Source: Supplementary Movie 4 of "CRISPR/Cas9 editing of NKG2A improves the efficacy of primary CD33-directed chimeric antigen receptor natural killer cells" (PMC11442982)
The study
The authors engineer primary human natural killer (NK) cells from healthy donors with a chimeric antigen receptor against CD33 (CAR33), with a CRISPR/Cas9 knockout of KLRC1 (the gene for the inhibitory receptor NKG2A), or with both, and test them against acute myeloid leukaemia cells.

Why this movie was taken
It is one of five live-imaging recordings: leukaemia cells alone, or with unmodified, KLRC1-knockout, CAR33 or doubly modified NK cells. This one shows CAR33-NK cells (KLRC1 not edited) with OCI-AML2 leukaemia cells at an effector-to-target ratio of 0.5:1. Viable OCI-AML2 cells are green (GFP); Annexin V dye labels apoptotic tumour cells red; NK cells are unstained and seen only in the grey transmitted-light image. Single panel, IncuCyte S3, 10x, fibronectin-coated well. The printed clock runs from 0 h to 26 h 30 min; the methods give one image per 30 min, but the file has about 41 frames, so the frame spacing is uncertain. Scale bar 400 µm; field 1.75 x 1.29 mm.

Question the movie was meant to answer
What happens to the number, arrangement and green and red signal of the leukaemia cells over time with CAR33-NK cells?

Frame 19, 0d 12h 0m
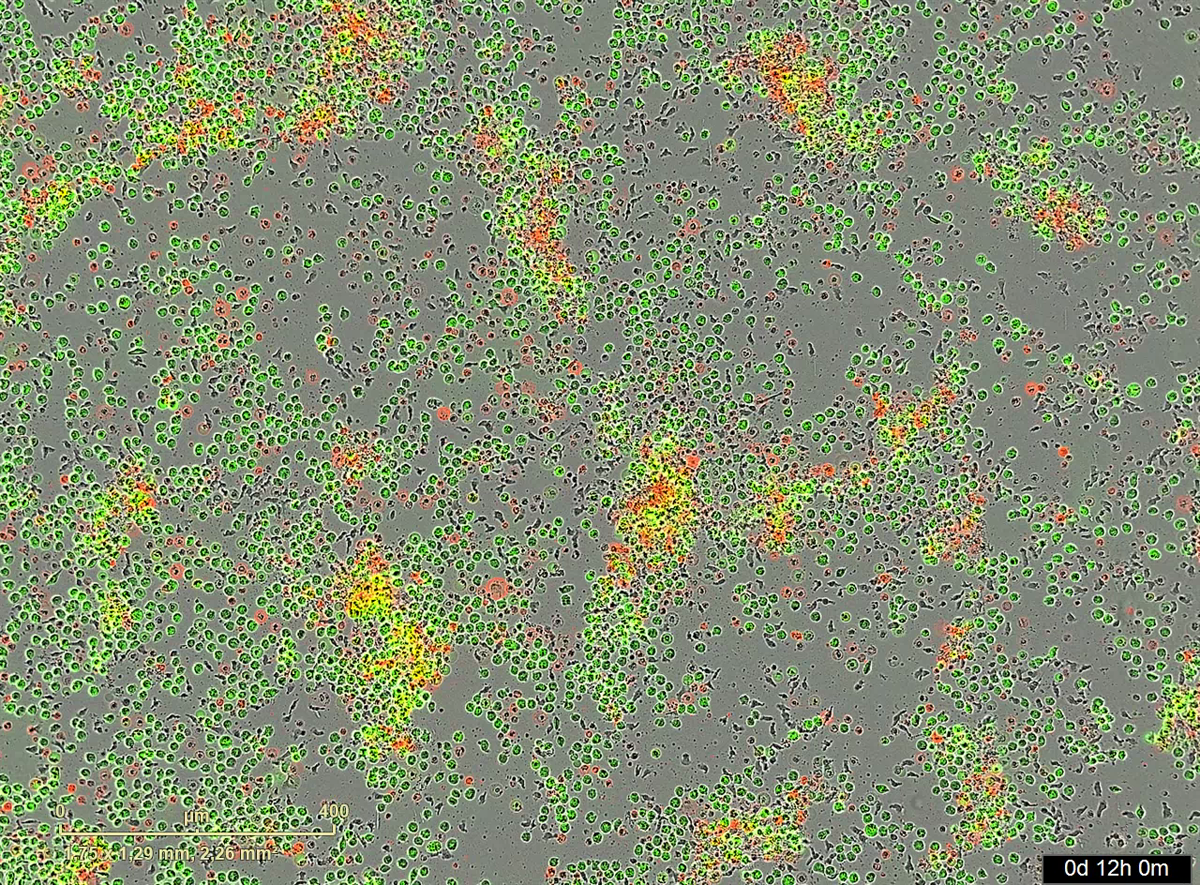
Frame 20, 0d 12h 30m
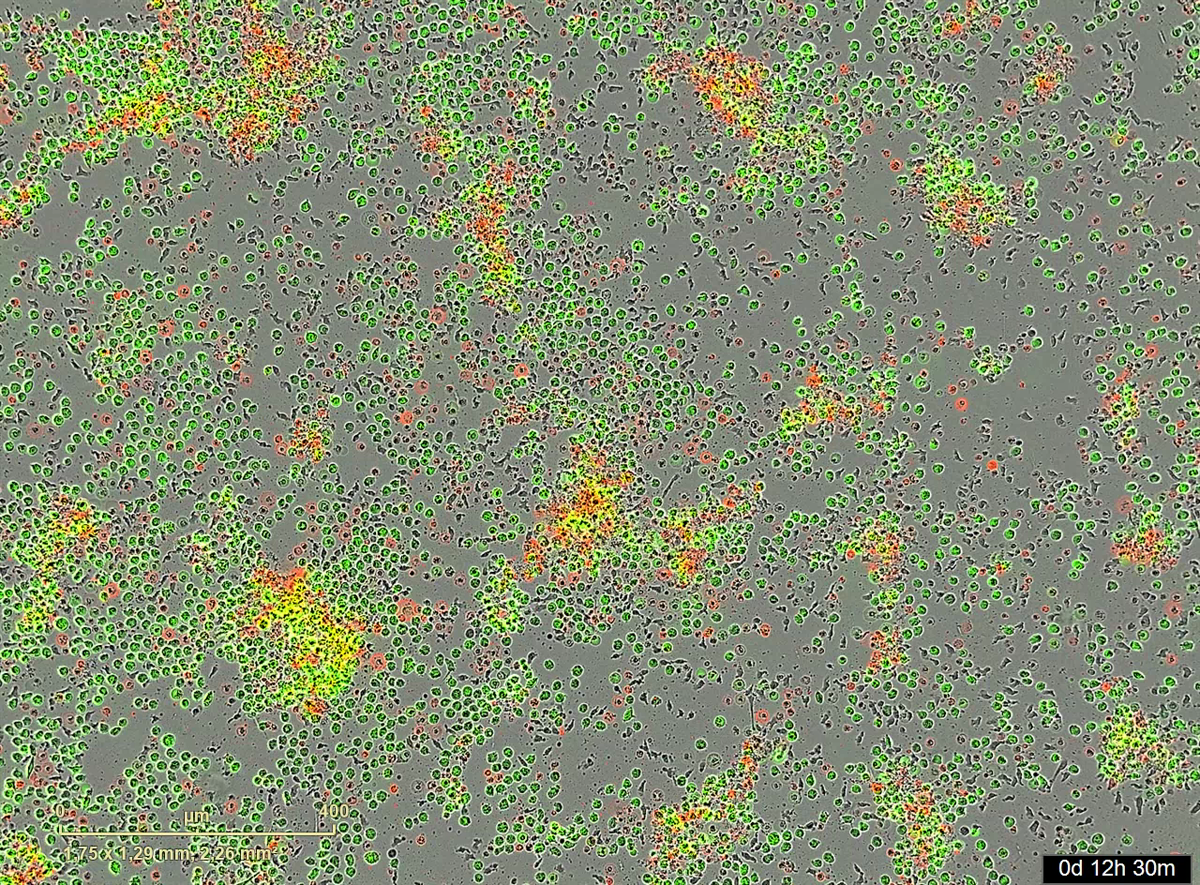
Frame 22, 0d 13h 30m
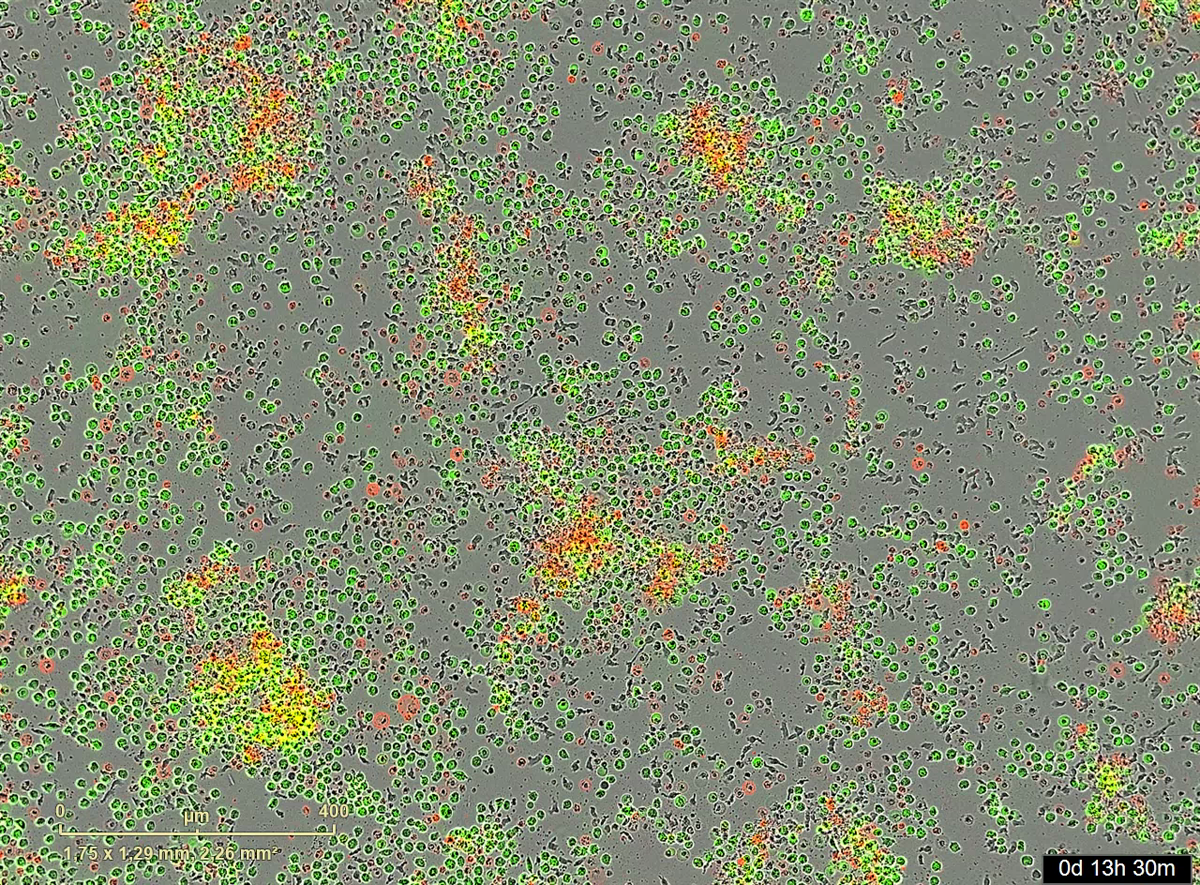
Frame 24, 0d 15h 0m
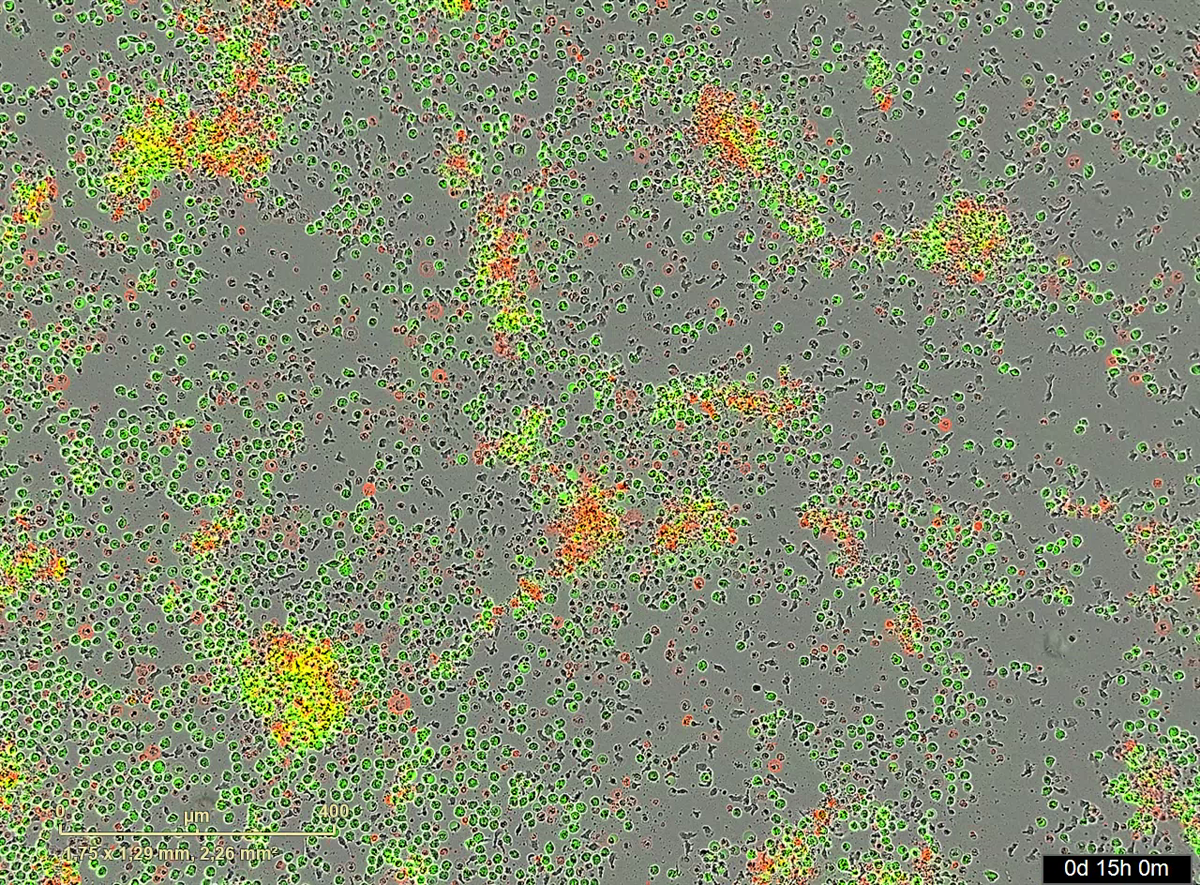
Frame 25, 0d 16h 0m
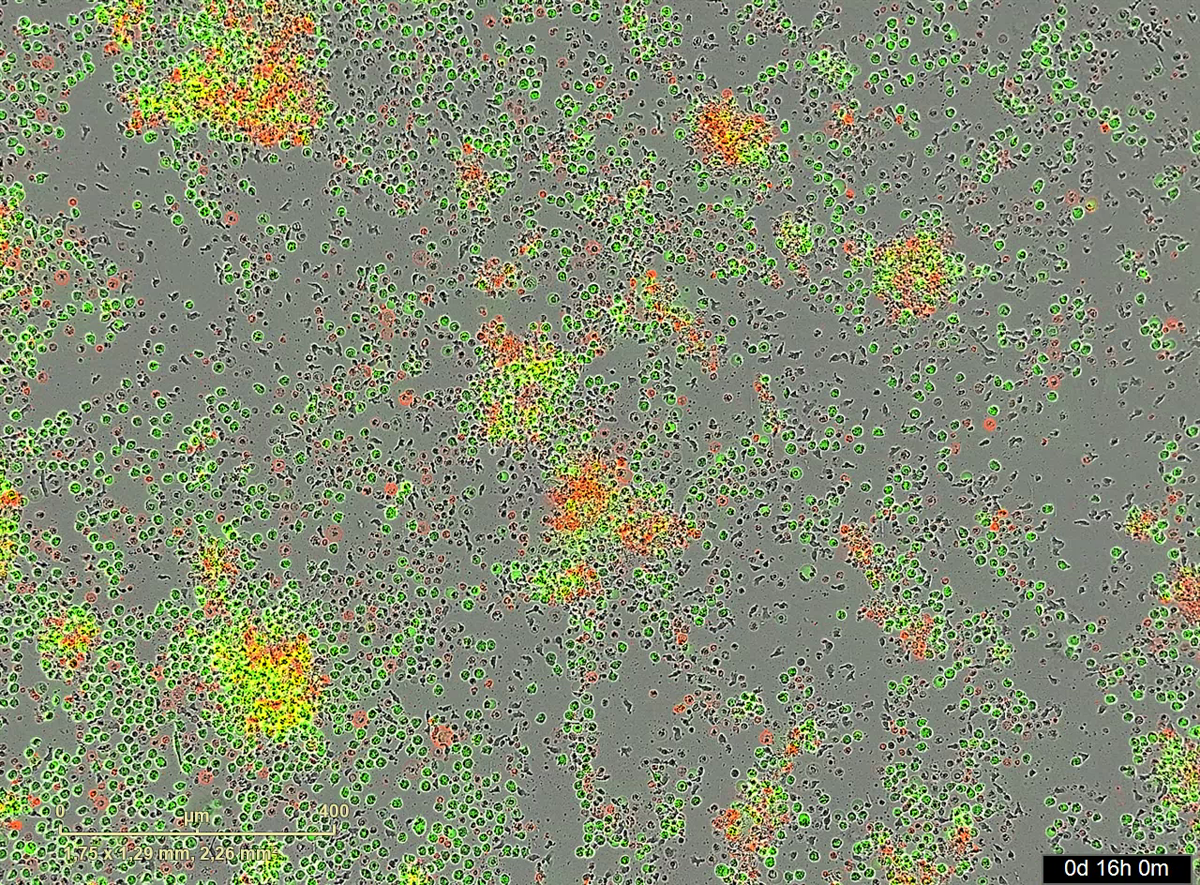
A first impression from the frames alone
Neighbouring aggregates of similar size die on schedules about eight hours apart. Seen: the core turns Annexin V-rich and GFP-poor by about 13.5-15 h and stays so. The mass merged at 12 h is just as densely packed but keeps strong GFP until about 22.5 h, then shifts toward Annexin V and holds that shift through several reshapings. Packing and time are similar, so neither alone sets death. Inference: the delay could come from few NK cells inside the mass, HLA-E induced locally by IFN-gamma acting on intact NKG2A, low CD33, or continuous replacement of dying cells by living cells from the surrounding sheet. The last would be a supply effect rather than resistance.

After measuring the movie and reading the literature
Leukaemia clumps lose green at different times
In one movie of leukaemia cells under CAR-NK attack, one clump lost its living (green) signal hours before another that lay in a sheet of living cells, although both bound similar amounts of death dye; the part of the field they lie in probably matters, but the cause is untested.

Under CAR33-NK attack, OCI-AML2 cells gather into clumps that mix GFP and Annexin V. The first reader proposed that a central clump and a lower-left clump die about eight hours apart.

The test of cause comes first, because it is weak. A link between clump colour and surrounding living leukaemia appears in the main movie (25 of 28 frames; partial -0.50 after time and area), but drops to 16 of 26 frames and -0.26 when the lower-left mass is left out, and to -0.05 when field position is also controlled. At matched neighbour density the core is still redder, and earlier. Ring NK-like density adds little. Labelled NK cells and inflow tracking are not available.

What is seen: one pair of clumps, diverging in 22 of 22 shared frames by red fraction and by green, but only 14 of 22 by red. The core goes from 0.51 at 10 h to 0.65 at 13.5 h and 0.77 at 22.5 h; the mass stays near 0.49 to 16.5 h, then rises to 0.54-0.59. So the core is not earlier in Annexin V; it loses GFP earlier, while red rises slowly in both. A late shift of the mass is real (median 0.50 to 0.57) but gradual from 18.5 h. The lag is about 11.5 h at one threshold and undefined above it. The mass is somewhat larger and usually darker, so packing was not matched, and other clumps fall between.

The best explanation, about even odds, is regional: the lower left keeps a living sheet and few non-green cells while the centre and right clear, and the clumps follow their region. The index used includes debris and is partly defined by green. KLRC1-knockout is the only movie in which the neighbour link survives position control (-0.31); the double edit does not (-0.07), and unmodified NK cells show almost none. Living cells entering, or simply lying over, the mass would look alike. A local NKG2A shield is unnecessary, as clumps are similarly unequal with KLRC1 edited, but editing is incomplete. CD33 is untested.

The paper reports apoptotic clusters and whole-well GFP loss (Fig. 4b,c) and does not compare clusters in the parts read. The nearest work opened, PMC5562680, already shows that local cell numbers change NK killing. What remains is a modest description from one pair in one field, with mechanism open.

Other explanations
LIVING CELLS ENTERING OR LYING OVER THE MASS (about 25%): for, green in the mass falls as its ring thins (over time green rho -0.76, ring rho -0.78), with a weak detrended link of red fraction to ring (-0.31). Against, no inflow was seen; shared time trends give the same; red rises too. Overlap alone gives the same colour.
THICKER MASS, POOR NK ACCESS (about 15%): for, the mass is darker; clump area is negatively related to red fraction in main (-0.25) but not once the mass is removed (-0.05). Thickness and NK entry were not measured.
LOCAL HLA-E/NKG2A SHIELD (about 4% as main cause): spread is similar with KLRC1 edited (0.21, 0.17 v 0.23). Against dismissing it: editing was only about 50% and spread also occurs with NT, so spread is a weak test.
LOW CD33 (about 2%): untested; no CD33 stain.
DISPLAY ARTEFACT alone (about 4%): cross-talk removal leaves 22/22; dense NK-free leukaemia gives smoothed red 19-29, below the threshold of 38. Clipping limits the numbers.

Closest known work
PMC5562680 (opened), nearest: NK-92MI with MCF7 in microwells; killing and time to first death depend on local cell number and on NK redistribution between wells. Same: local numbers change how much and when targets die. Differs: imposed wells, carcinoma cells, no free clumps.
PMC8410835 (opened in part): need for high local CTL density in killing (additive cytotoxicity). Differs: CTL, solid-tumour targets.
PMC11442982 (source, opened): clusters and bulk GFP loss only.
PMC4820656, PMC4422268 (search results only, not opened): NK heterogeneity in microwells; NK infiltration of spheroids.
Left as new: only the description that free leukaemia clumps in one well lose GFP at different times while Annexin V signal is similar, in one pair.

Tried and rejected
Immediate-neighbour effect as established cause: lowered from about 70% to 50% and widened to 'region', because it does not survive leaving out the mass plus position control in the main movie. Nearly constant red in the mass: withdrawn, red rises 71 to 92. Annexin V as the early difference: rejected (14/22). Phase-correlation tracking: failed for the core at frames 26-31, replaced by hand-linked positions. One curve of colour against ring density for all genotypes: only partial. Ring NK density as independent predictor: weak or opposite sign. Inflow tracking: not attempted; frames are 30-60 min apart and the field shifts.

